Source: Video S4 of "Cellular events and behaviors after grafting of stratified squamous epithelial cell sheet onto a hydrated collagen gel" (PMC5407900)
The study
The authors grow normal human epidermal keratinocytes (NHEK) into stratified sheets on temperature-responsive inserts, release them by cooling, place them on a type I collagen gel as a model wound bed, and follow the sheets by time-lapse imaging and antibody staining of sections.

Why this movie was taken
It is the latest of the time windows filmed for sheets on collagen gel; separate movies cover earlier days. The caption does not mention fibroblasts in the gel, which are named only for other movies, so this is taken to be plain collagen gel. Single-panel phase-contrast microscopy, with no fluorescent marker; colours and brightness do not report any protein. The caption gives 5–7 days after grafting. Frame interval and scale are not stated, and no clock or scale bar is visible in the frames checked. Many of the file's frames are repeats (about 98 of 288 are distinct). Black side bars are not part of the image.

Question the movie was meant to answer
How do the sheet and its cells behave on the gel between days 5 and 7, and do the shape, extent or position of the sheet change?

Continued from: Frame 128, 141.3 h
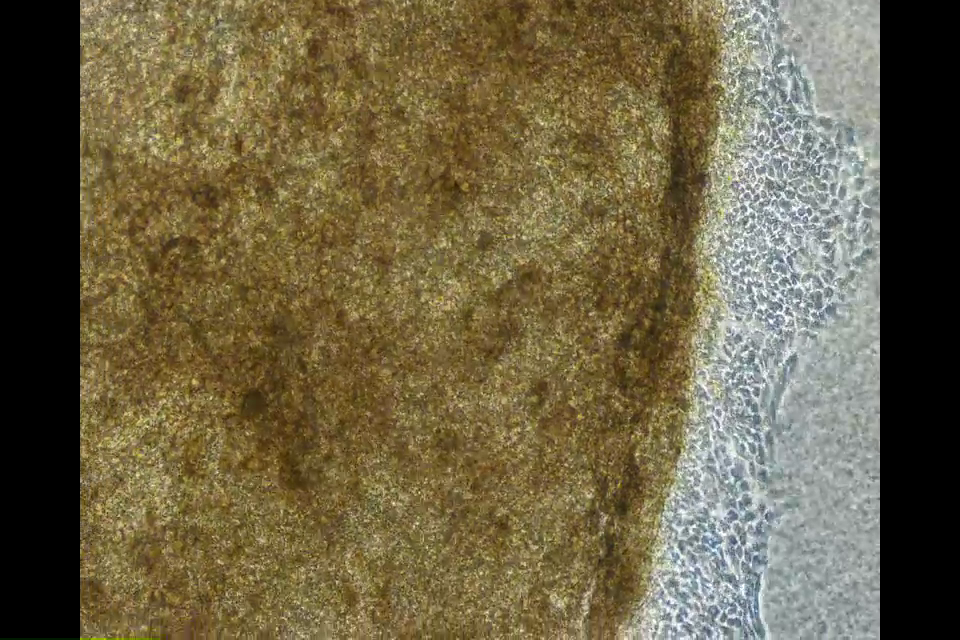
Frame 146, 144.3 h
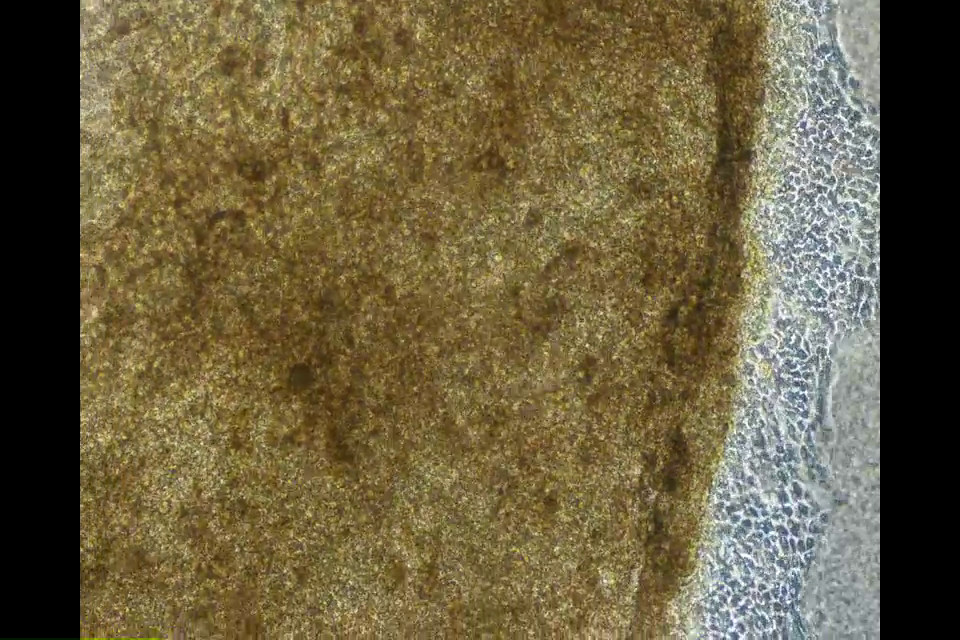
The keratinocyte graft is still advancing steadily over the collagen, while the sideways slip fades from the thick sheet to the front. Marks deep in the sheet, the rim, a small bright body just outside it and the lower apron's edge all gain similar ground toward bare gel, with no clear stretching or crowding. Sheet marks also slip clearly along the margin, the bright body less so, and the notch and a small bulge on the lower edge hardly at all. This supports the shear proposed earlier, though edge cells remodelling the front's outline could mimic some of it. Apron cells probably grip collagen through integrins and resist the slip, while junctions strain or neighbours exchange to absorb it.

The lower apron stays contiguous behind its smooth border, with no detached cells. Apron cells look more sharply outlined and compact, but contrast has risen too. The tongue's tip has now left the field, so its looser cells cannot be followed.

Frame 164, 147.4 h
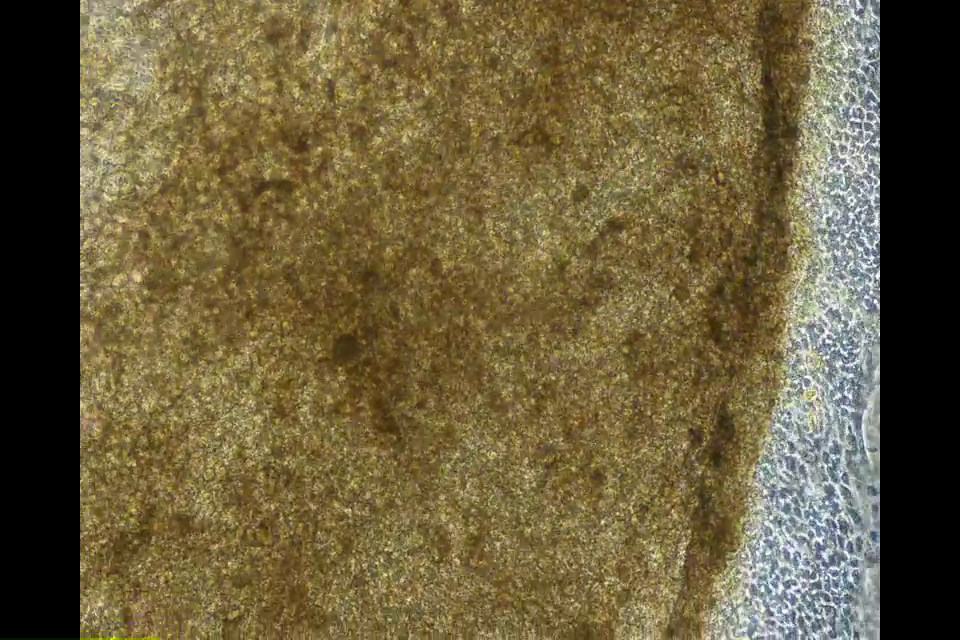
The keratinocyte graft continues outward at a nearly constant rate, and shear along the margin now runs through the thick sheet itself. Marks deep inside and along the rim gain similar outward ground, with the rim very slightly ahead, but the slip along the margin is about half as large again deep inside as near the rim. The thick layer is cohesive, then, without being rigid; junctions probably spread the strain over many rows of cells. The lower apron's edge gains roughly similar ground, with no clear crowding. The small bright body beside the rim keeps pace outward but slips still less sideways, as expected if integrin grip on collagen holds the apron back.

That body is later joined by a short row of refractile spots, possibly rounding or shed keratinocytes, although fragmentation or focus could produce the same look. As the sheet moves, a paler region comes into view at its inner side. It may be thinner tissue behind the dense graft, but that is uncertain. Almost all bare gel has now left the field, so further advance of the front can hardly be tested.

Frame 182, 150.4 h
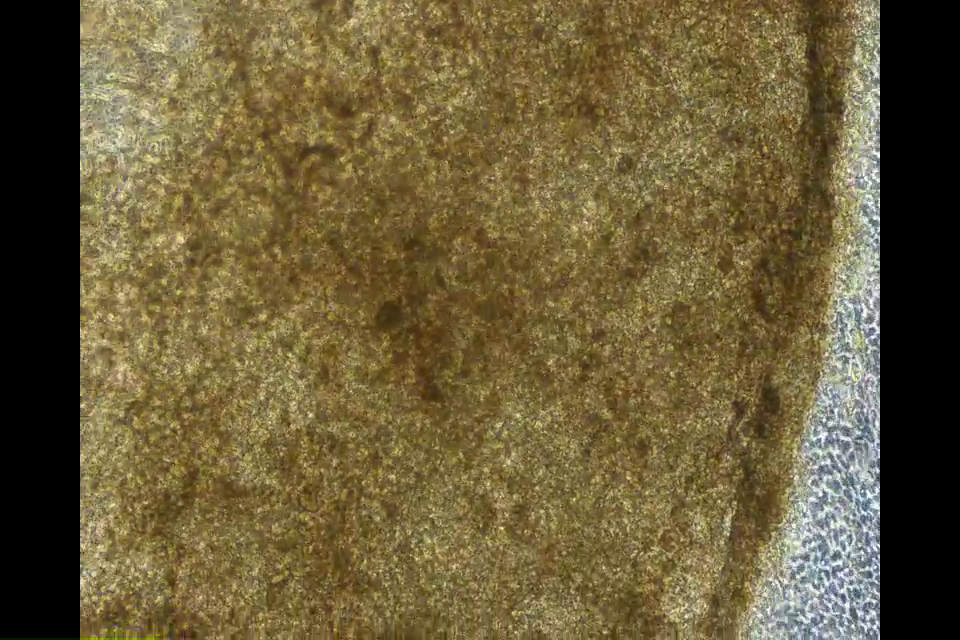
The thick keratinocyte sheet keeps gliding outward without a pause and now carries the last visible bare gel out of the field. Marks deep in the sheet, the rim and the dark spots along it share almost the same outward displacement, in small even steps, so there is no measurable stretching in that direction. The slip along the margin is again clearly larger deep inside than near the rim, so the stratified layer is shearing while it travels. It stays continuous throughout, as expected if desmosomes and adherens junctions hold the cells together, with the rim probably restrained by the apron's grip on collagen.

The refractile spots beside the rim keep pace outward, so the remaining strip of apron is not visibly being overrun. They blur too much to show how far the shear extends into the apron. With the front gone, traction by leading cells and a push from behind can no longer be told apart here.

More of the paler inner region has moved into view, and it shows wavy, elongated outlines. This supports less dense or thinner tissue there, perhaps fewer or looser layers, though nothing shows that it thinned during this interval.

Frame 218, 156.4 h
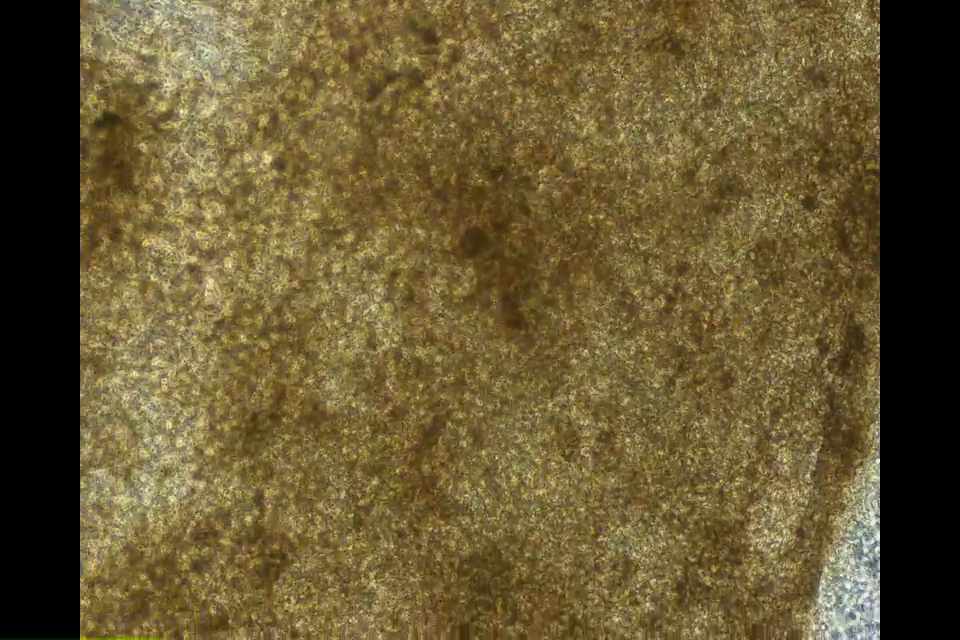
The keratinocyte sheet keeps gliding outward at a steady pace while it continues to shear along its margin. Marks from the inner side to the rim gain nearly the same outward ground, so there is still no clear stretching in that direction. Their slip along the margin falls gradually, from largest deep inside to about a third less near the rim. A slow turn of the sheet would also make its upper and lower parts advance by different amounts, and they hardly do, so shear is the better reading. Apron cells gripping collagen through integrins could hold the rim back, while junctions spread the strain across many rows of cells. The difference narrows toward the end, so the shear is easing.

At the inner side, a dense patch enters the field behind the paler region. The pale tissue is therefore not simply a thin trailing end; the graft is probably uneven in thickness or layering. Compact apron cells remain beside the rim, but too few are left in view to judge their movement.

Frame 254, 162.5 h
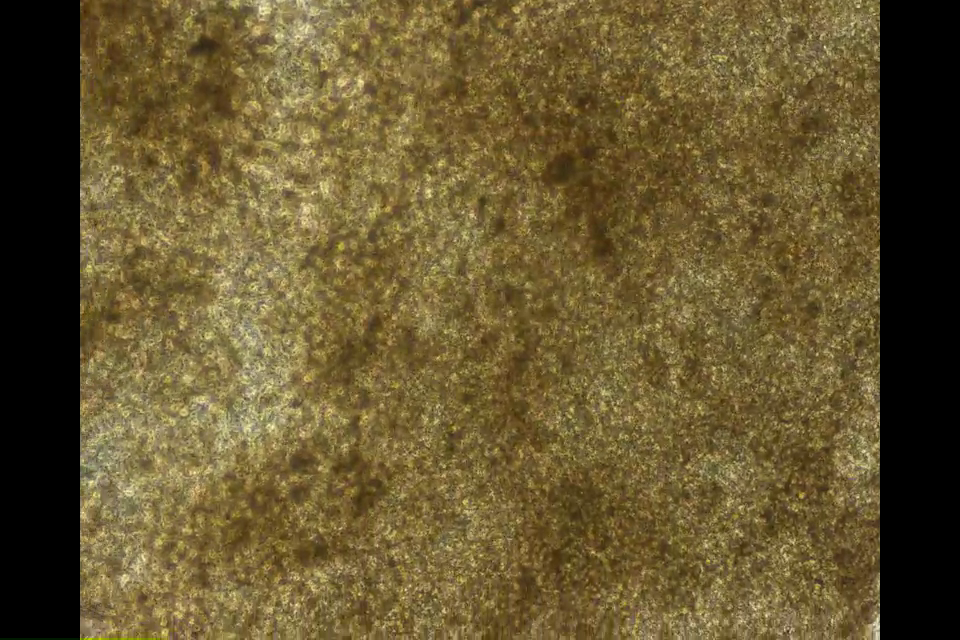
The thick keratinocyte sheet keeps gliding outward and along the margin, and it has now carried its rim almost entirely out of the field. Stratified tissue fills the view, so grip and crowding at the front can no longer be followed here.

Inside the sheet, the dark bodies, the dense patches and the pale band between them travel as a lasting pattern, so cells are mostly being carried rather than changing neighbours. The strain within it has changed, however. The slip along the margin has nearly evened out, whereas tissue deep inside now moves outward about a sixth faster than tissue toward the rim. The visible sheet therefore shortens slightly in that direction, by a few per cent, which means mild compaction behind a more slowly moving margin. That fits a push from the interior better than a pull from the front, though a rim held by its own adhesions would look similar.

More dense tissue enters behind the pale band, strengthening the view that the graft is unevenly layered. The band's wavy, elongated outlines persist without visible opening. Junctions probably keep this thinner-looking region continuous under load.

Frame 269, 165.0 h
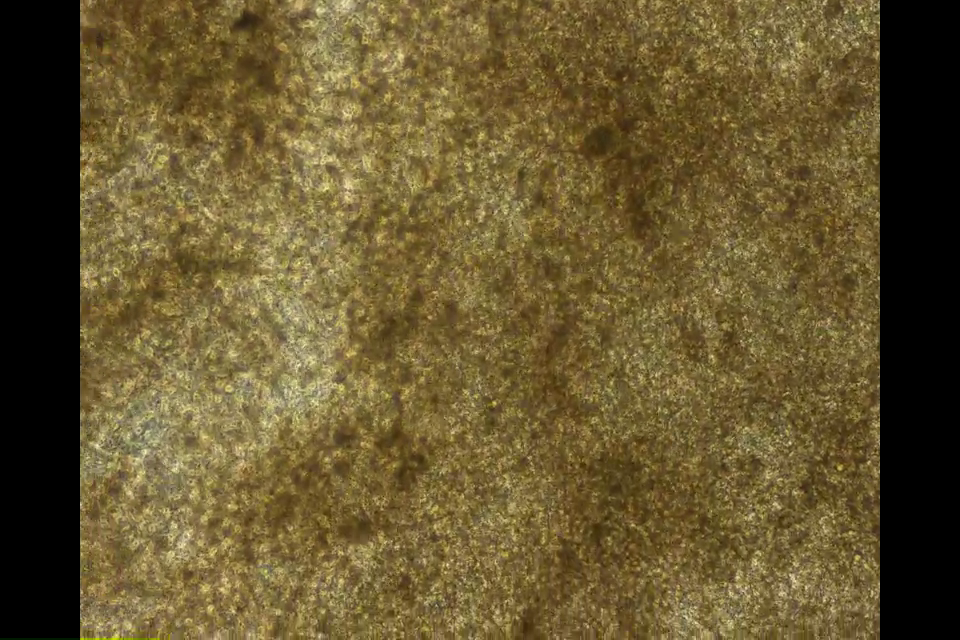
The stratified keratinocyte sheet keeps sliding outward and along the margin, and it continues to compact gently as it goes. Tissue deep inside moves outward about a fifth faster than tissue nearer the departed rim, and marks across the field draw together by roughly half a per cent per hour. The deep tissue is itself moving a little faster than before. The slip along the margin is now slightly smaller deep inside than toward the rim, the reverse of the earlier shear. Spreading or crowding in the interior could be pushing against a slower margin, although growth or thickening is not seen directly. Desmosomes and adherens junctions probably keep the layers together, so neighbouring cells are carried along rather than exchanged.

The pale band keeps its fine, elongated outlines, with no tear or visible infilling. A dense streak still reaches toward it from the inner side, so its uneven layering has lasted while the sheet moved. With the rim and bare gel gone, stage drift can no longer be tested, but drift would move all marks alike and cannot produce these differences.

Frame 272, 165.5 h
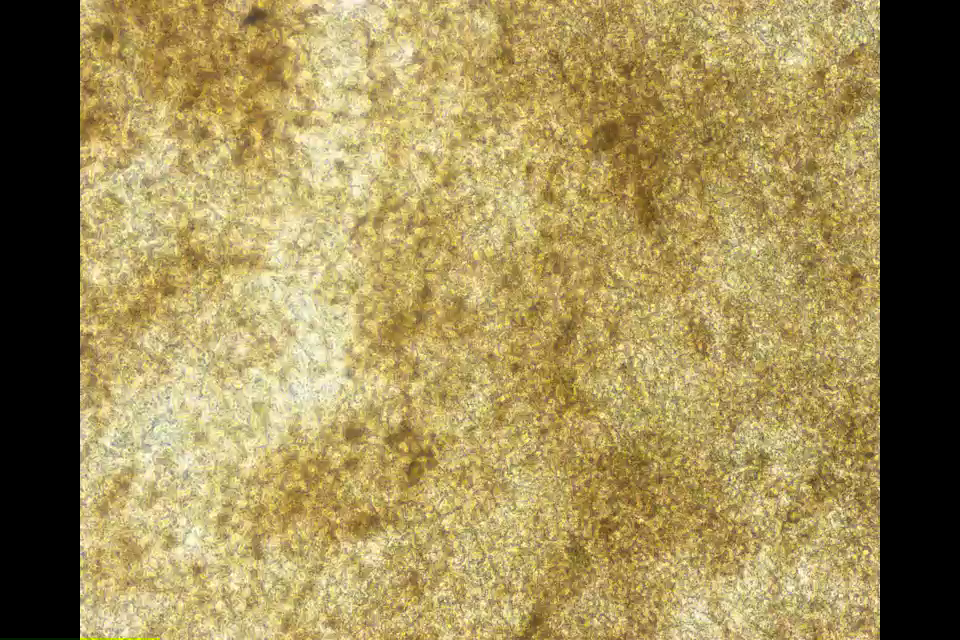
The stratified keratinocyte sheet slides a little farther outward and along the margin. All marks move in the same direction, but the tissue at the inner side again covers slightly more outward ground than the tissue nearer the departed rim, so the gentle compaction continues even over this short interval. Desmosomes and adherens junctions probably keep the layers moving together. With no front or bare gel in view, the source of the force and any shared stage drift remain untested, although drift could not create a difference between marks.

The pale band travels with the dense patches on either side and keeps its shape, and the dense streak still reaches into it, so the uneven layering persists without a tear or infilling. The whole field brightens together, so the paler sheet is not evidence of thinning or shedding. Cell outlines are also smeared by compression, which prevents any judgement of flattening or neighbour exchange.

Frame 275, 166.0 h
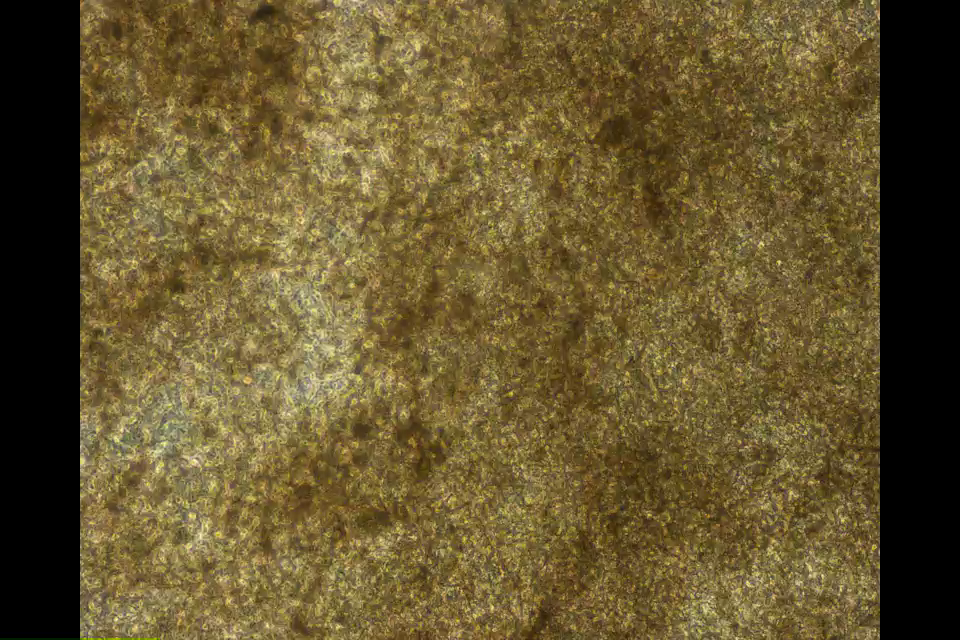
The stratified keratinocyte sheet takes another small step outward and along the margin. Tissue at the inner side again moves slightly farther outward than tissue nearer the departed rim, so the sheet is still being gently compacted, with no sign of stretching. Desmosomes and adherens junctions probably keep the layers moving together, but the force behind the motion and any shared stage drift remain untested without the front or bare gel in view.

Cell outlines are legible again: many cells in the pale regions look small and closely packed, among others that are elongated, with no gap or tear between them. This supports continuous epithelium there, perhaps with fewer layers, although overlapping layers make individual shapes uncertain. The upper pale band stands out less, but the whole field darkens, so this does not show infilling or thickening. The dense streak persists, so the uneven layering is still being carried along.

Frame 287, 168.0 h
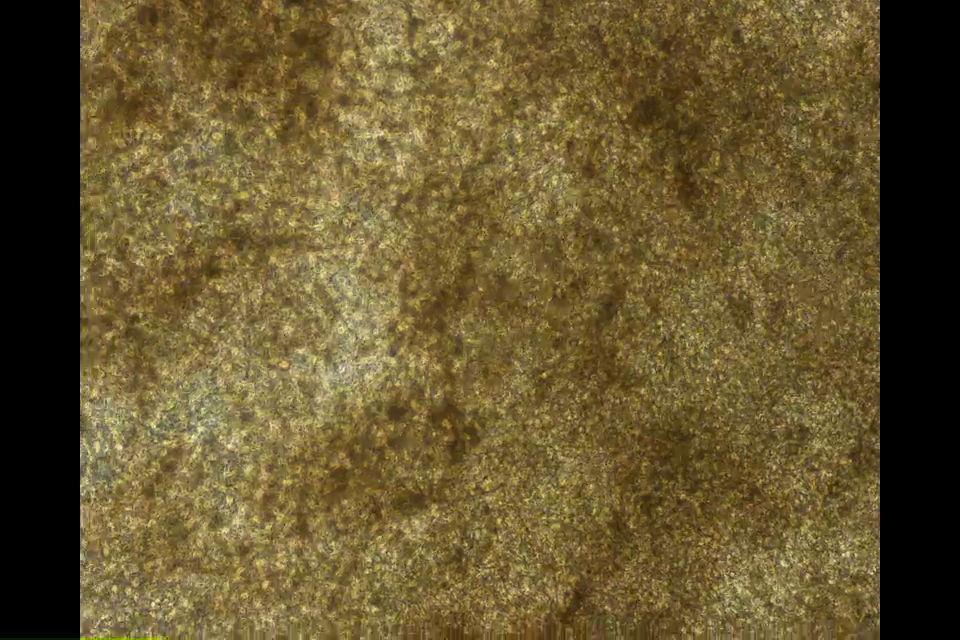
The stratified keratinocyte sheet reaches day 7 still sliding outward and along the margin, with no sign of slowing. The deep tissue moves somewhat faster outward than tissue nearer the departed rim, so mild compaction continues, while the slip along the margin has weakened and is now smaller deep inside. A single bright, refractile cell, probably rounded or shedding, keeps its place relative to the nearby dark body and pale band. Neighbours here are therefore carried together rather than visibly exchanged, as expected if desmosomes and adherens junctions bind the layers. The uneven layering persists without a tear, and more pale tissue enters at the inner side.

Over the movie, the graft's position clearly changed: while the front was visible, sheet and apron advanced together over nearly stationary gel, without retracting. Integrin-based traction by apron cells could explain this, but an interior that moves faster than its margin, at the start and again now, fits a push from tissue behind. No bare gel has been in view since about 150 h, so a steady stage drift cannot be excluded for the later part, but it could not produce differences within the sheet.

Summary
A stratified keratinocyte sheet lies on collagen, bordered by a thin cellular apron. In re-epithelialization, basal-type cells generally pull on matrix through integrins, while desmosomes and adherens junctions carry force through the tissue. Here the thick sheet travelled with its apron, at about one apron-cell width per hour, over gel whose texture hardly moved outward. At 120–122 h the sheet moved faster than the tip of the tongue, crowding the apron; by 127.2 h the tongue kept pace and the apron then held its width. Its tongue was briefly led by a narrow file at 128.7 h, blunt by 130.7 h and broad with compact, joined cells at 138.3 h. The tongue left view by 144.3 h and the last bare gel by about 150 h. From about 124 h the sheet also slipped along its margin, which the apron did not share; this slip peaked near 155 h and then weakened. From about 156 h the interior again outran tissue nearer the rim, compacting the sheet gently until 168.0 h without visible tearing. The driving force remains unknown.

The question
The movie answers partly. Position changes clearly: frames at 127.2, 128.7 and 138.3 h show rim, interior and front advancing together without retraction, and 156.4 to 168.0 h shows interior marks still moving. Shape changes modestly, through remodelling of the tongue and notch, shear along the margin and compaction of a few per cent late on, while front cells stay contiguous. Local coverage of the gel grows while the front is visible. Total extent is unanswered, because the opposite margin never appears: the graft could have expanded or simply moved. The gel's own texture, usable until about 147 h, rules out stage drift or outward flow of the visible gel as the cause of the advance; about a third of the early sideways slip is shared by the gel. Later, shared drift cannot be excluded, but it cannot create differences within the sheet.

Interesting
1. The thick sheet is transported along with its apron, rather than staying put while cells migrate out of it. In the authors' day 2–4 movie the thick ridge also travels, but for much of it front cells outpace the interior, whereas here the interior leads the front at 120–122 h and the rim side after 156 h. A pushing interior could explain this, and keratinocyte sheets can move in coordination even without a free edge [PMC6131553]. Confidence is high for the motion, low for the cause. Beads in the gel, whole-graft imaging, and blocking either integrin β1 or proliferation would separate pull from push.

2. The sheet slips along its margin while the apron slips no more than the gel. The shear lies inside the sheet at first, is confined near the rim by about 135 h, and spreads back into the sheet from 141 h. Apron grip on collagen, with strain taken up by cell rearrangement, could produce this. Confidence is high for the shear, moderate for the grip. Tracking labelled nuclei in both zones while imaging adhesions would test it.

3. The narrow leading file is absorbed into a broad front within about two hours, and later the concave notch and lower edge are lined by elongated cells behind a smooth border. In other epithelia, concave edges tend to close by purse-string-like contraction and convex ones by crawling [PMC12527913], so the edge here may mix both. Confidence is moderate for the shapes, low for the mechanism. Higher-resolution imaging of actin and E-cadherin, with traction mapping and mild junction disruption, would test it.

